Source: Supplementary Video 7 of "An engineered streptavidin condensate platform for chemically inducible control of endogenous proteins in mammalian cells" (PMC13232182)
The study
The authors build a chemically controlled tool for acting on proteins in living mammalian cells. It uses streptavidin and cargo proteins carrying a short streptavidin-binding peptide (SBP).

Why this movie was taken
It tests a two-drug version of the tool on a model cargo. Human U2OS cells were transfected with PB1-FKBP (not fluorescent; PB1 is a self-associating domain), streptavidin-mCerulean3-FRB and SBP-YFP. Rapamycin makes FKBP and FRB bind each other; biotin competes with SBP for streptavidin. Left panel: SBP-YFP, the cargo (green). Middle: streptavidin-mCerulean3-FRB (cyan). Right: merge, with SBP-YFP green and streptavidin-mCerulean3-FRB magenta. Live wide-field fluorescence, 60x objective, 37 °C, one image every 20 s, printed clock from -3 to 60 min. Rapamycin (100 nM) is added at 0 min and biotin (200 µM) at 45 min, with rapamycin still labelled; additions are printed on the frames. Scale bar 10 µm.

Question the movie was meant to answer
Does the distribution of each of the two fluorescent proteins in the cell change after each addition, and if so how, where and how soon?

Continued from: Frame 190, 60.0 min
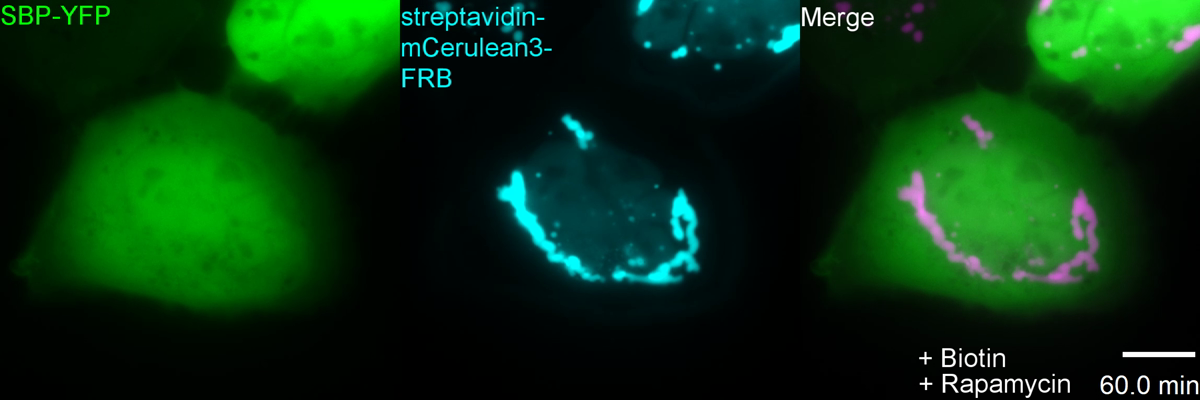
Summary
The system separates building a scaffold from holding a cargo. Before drugs, SBP-YFP and streptavidin-mCerulean3-FRB are diffuse. Rapamycin probably crosslinks multivalent streptavidin-mCerulean3-FRB to PB1-FKBP oligomers, which are not visible here. Both fluorescent proteins condense first as beads along the lower cell's margin and as puncta in a dim neighbour (0.3–0.7 min), then in the lower cell's cytoplasm (about 2 min), and last in the bright upper cell (from about 4 min). The cytoplasm drains, while the lower cell's diffuse nuclear pool holds steady from 7 to 45 min. Bodies grow until about 7 min, then spend over half an hour colliding, sticking and gathering inward without rounding up.

After biotin at 45 min, cargo leaves while the scaffold stays. SBP-YFP is gone from the dim neighbour's puncta by 45.7 min, from the lower cell's condensates by 46.7 min, and from the upper cell's largest body by 48.3 min. Biotin probably fills SBP-binding pockets without touching the FKBP–rapamycin–FRB bridge. At 60 min, SBP-YFP is diffuse in cytoplasm and nuclei, and streptavidin-mCerulean3-FRB remains condensed.

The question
Yes, clearly for these few cells. Rapamycin moves both proteins from diffuse to shared cytoplasmic condensates, starting within a minute and well established by 3–7 min, depending on the cell (compare -3.0 with 3.7, 7.0 and 14.7 min). They stay together through 45.0 min. Biotin then redistributes only SBP-YFP, which spreads through cytoplasm and nuclei; loss starts within about 20 s in the dim neighbour and is complete to the eye about 0.7, 1.7 and 3.3 min after biotin in the dim, lower and upper cells (45.7, 46.7 and 48.3 min). Streptavidin-mCerulean3-FRB stays in condensates to 60 min. The movie answers only partly on mechanism: PB1-FKBP is unseen, no single-drug or vehicle control is shown, and bright diffuse cargo could hide a small bound remnant.

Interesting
First, the condensates barely round over tens of minutes, yet many bodies empty in about a minute. This suggests a gel-like network permeable to small proteins. It is also much faster than SBP leaves streptavidin unaided in vitro (half-time about 14–23 min) [PMC3712923], so biotin probably displaces the tag actively; the in vitro conditions may differ. I am fairly confident of the contrast, less so of the material state. FRAP of scaffold and cargo, with varied PB1 valency, would test it.

Second, both drugs act in the same order: dim neighbour, lower cell, bright cell. Cells with more binding sites may use up incoming rapamycin, then biotin. In other work, HeLa cells with high streptavidin hook and cargo levels also released late, and slow biotin uptake was limiting [PMC12708715]. Smaller bodies also empty before the largest, as they do in the same study's companion movie of a PB1–streptavidin scaffold. Confidence is moderate, because only three cells are compared and display saturation can delay apparent loss. Drug titration with expression measured per cell would test it.

Third, the lower cell's rim formed at or near its margin, but from about 15 min the cell spread a thin, nearly cargo-free sheet several micrometres past it while the condensates moved inward. Freed cargo then lit up this sheet. Spreading is well supported; whether actomyosin flow or motor transport gathers the condensates is a guess. A membrane marker, with actin or microtubule inhibitors, would separate these.

